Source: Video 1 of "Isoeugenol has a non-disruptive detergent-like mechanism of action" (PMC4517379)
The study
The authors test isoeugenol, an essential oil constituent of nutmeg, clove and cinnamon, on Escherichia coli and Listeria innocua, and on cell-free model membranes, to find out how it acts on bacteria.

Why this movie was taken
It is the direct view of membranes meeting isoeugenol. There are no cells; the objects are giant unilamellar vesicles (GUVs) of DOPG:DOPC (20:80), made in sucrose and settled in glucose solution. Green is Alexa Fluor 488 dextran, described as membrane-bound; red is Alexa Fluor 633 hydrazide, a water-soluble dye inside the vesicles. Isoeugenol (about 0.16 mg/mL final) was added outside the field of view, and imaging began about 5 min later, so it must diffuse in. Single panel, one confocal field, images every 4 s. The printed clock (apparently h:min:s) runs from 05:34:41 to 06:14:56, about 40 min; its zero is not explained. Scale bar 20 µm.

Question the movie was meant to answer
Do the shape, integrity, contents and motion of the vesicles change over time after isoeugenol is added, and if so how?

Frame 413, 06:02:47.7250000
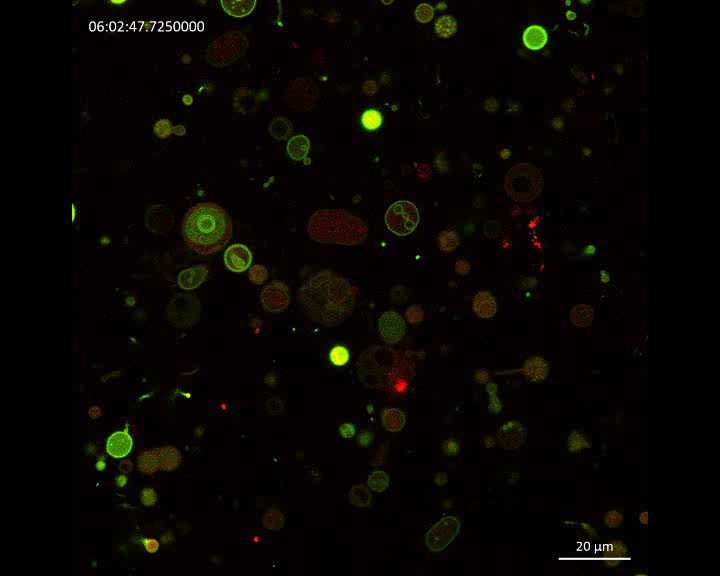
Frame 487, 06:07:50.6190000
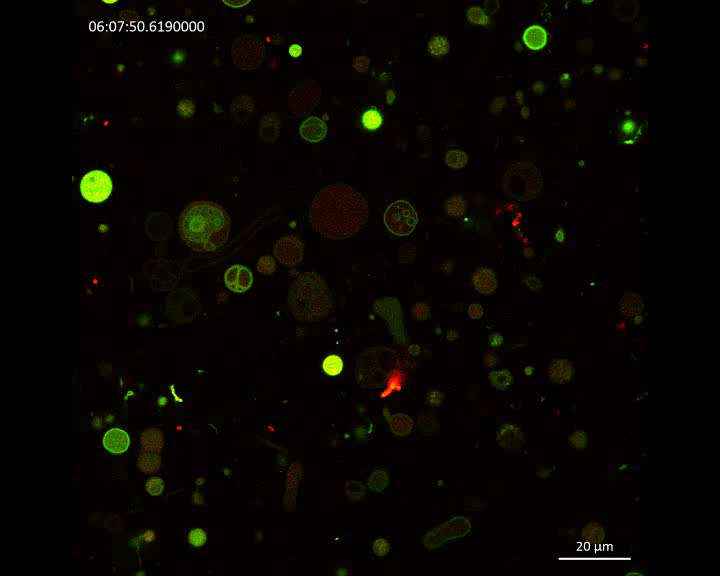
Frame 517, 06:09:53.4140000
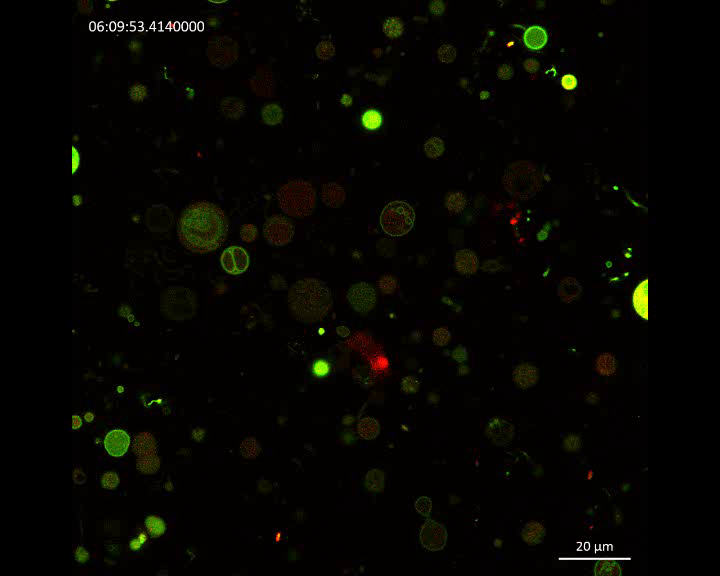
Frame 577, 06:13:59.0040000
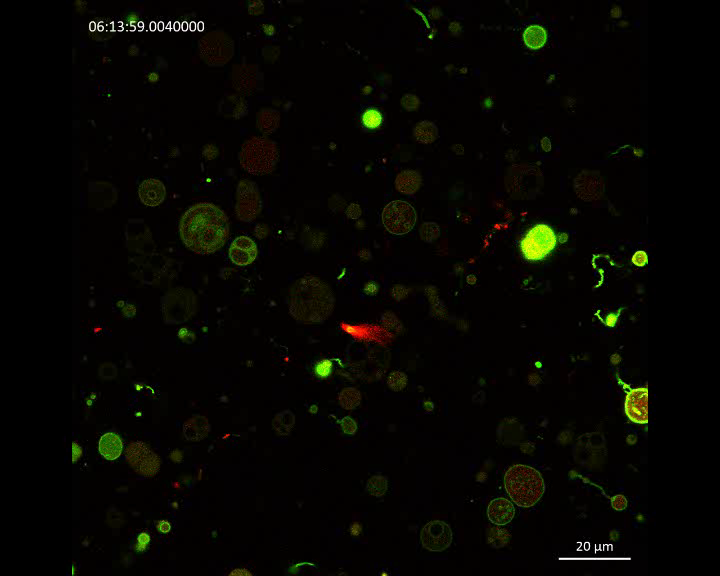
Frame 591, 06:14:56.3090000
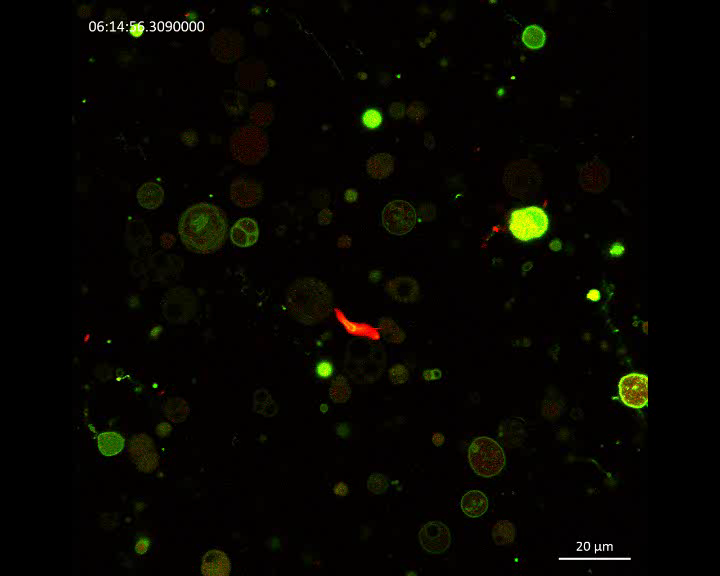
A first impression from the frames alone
A three-armed star pinches off a daughter, giving an estimate of excess area. Seen: a round section of about 16.5 µm becomes a star, then an oblong body plus a smaller section within seconds, and later two round vesicles about 11 and 7 µm across that stay close. Inference from geometry: two such spheres have about 21% more area than one sphere of the same total volume. A bilayer can stretch elastically by only a few percent, so area was added, released from a hidden store, or left over after water loss. An original sphere of about 13 µm losing roughly a quarter of its volume would give the same result; the early section measured up to 11.5 µm, which favours added area only if that section was equatorial. Protein-free division of a cargo-filled vesicle is notable in itself.

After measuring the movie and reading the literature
Star-shaped vesicle becomes two, with spare membrane
One dye-filled artificial vesicle exposed to isoeugenol went from a ball to a sausage, a flat disc and a three-armed star, then became a large and a small ball that stayed together; its outlines suggest about 14 to 22 percent more membrane around roughly the same volume, but neither the cause nor a complete split was tested.

What cannot be tested comes first: there is one confocal plane, no z-stack, no isoeugenol-free movie and no dye-exchange test. The cause of the shape change and the completeness of division are therefore open.

A vesicle has a nearly fixed skin and content, so its outline tells how much spare skin it carries. The question is whether this vesicle gained skin or lost water before becoming two.

The event is real, and it is one event in one vesicle. One connected outline turns triangular at frames 497-499, has three arms at 500-501, and in this plane becomes an oblong body plus a smaller one at 502. Two near-round bodies of 10.8 and 6.4 µm follow, measured in 81 frames. There are no cuts.

The earlier history helps. The vesicle was first cut off its equator while wedged among neighbours, then moved free and held a section of about 11.65 µm while a static reference did not change. Its edge in luma was then as sharp as two of three references, so the plateau was probably near the equator; in the red channel alone the same test is less favourable. It then stretched into a sausage: computed volume stayed at 806-864 µm³ while area rose from 421 to 480 µm². The large round section before the star would be over twice that volume as a sphere; a disc about 7 µm thick fits.

Against the plateau, the pair has area +22% and volume +3% in frames 509-550, but +14% and -7% in 551-591; area is above +10% in 74 of 81 frames. So the reader's 21% is at the upper end. A 13 µm start would need almost no added area. Dye intensity against five neighbours changed by 0.98-1.14, not 1.33, but shared water loss would be invisible. Of three vesicles budgeted, only this one kept its volume; one lost about 14% with no area gain. Added area is favoured here and is not a rule for the movie.

'Pinches off' overstates it. The two bodies stay 8.7-11.8 µm apart while drifting about 22 µm together, and a faint bridge appears.

The paper arrows this very star in Figure 6E, reports division, and invokes excess area from inserted molecules. Similar routes are known with PEG-lipids and photoswitches. What is left is a rough area budget for one vesicle.

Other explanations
(1) Water loss from a larger sphere, about 30%. Using the 11-frame pair sizes, a 13 µm start needs area +1%, volume -24%; 12.5 µm +9%, -14%; 12 µm +18%, -3%. For: orange doublet, late -7%, softer red edge. Against: flat volume through the prolate stage, luma edge, dye ratios, dilute additive. Evaporation, leak and shared deflation are uncontrolled. (2) Area released from hidden folds or tubes, about 10%: none visible on this vesicle. (3) Light-driven lipid oxidation, about 10%: red bleaches from 58 to 27; the dim reference stayed round under the same light to about frame 340, so it is not the light alone acting early. (4) Two vesicles meeting: rejected, one connected outline with three arms. (5) Complete fission: not shown. Centres stay 8.7-11.8 µm apart in frames 509-587 while the pair drifts about 22 µm, and a faint greenish bridge appears at 519; a thin neck or adhesion is likely. The gap at 502 holds for this plane only.

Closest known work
Nearest: the source paper PMC4517379 (opened): shows this star, reports division and explains shapes by excess area; left as new is only a rough area and volume budget for one vesicle. Nearest outside: PMC4503622 (opened): PEG-lipid insertion takes a GUV through oblate and prolate to one large and one small lobe, reduced volume 0.83 at 8 min from 3D stacks; same kind of route, different amphiphile, and the authors suggest water loss. PMC6096984 (opened): inserted photoswitch raises area about 5% at constant volume and drives budding; same logic, smaller effect, n=30. PMC10276845 (opened): starfish polymersomes; credits liposome stars to volume reduction and cites Wintz et al. 1996 (not opened). PMC9224789 (opened): review of amphiphile-driven budding and division. PMC10598287, PMC8155335, PMC6336860, PMC8785185, PMC10859933: search openings only.

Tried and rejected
Backward tracking lost the vesicle before about frame 229; forward tracking filled in. First edge script failed; the second used few sectors for the clipped and final states (14 and 13), so it was repeated in red and luma with many more. Body-of-revolution values from frame 447 on (1330-1800 µm³) rejected: a face-on disc breaks the assumption. Fixed-threshold segmentation merged the pair with a neighbour; watershed used. The first +25% estimate came from selected frames 509-550 and was replaced by all 81 trackable frames. One reference section fell from 9.6 to about 6.5 µm near frame 300 and was not used after that. Searches for essential-oil area expansion and starfish lipid vesicles gave no closer open paper.

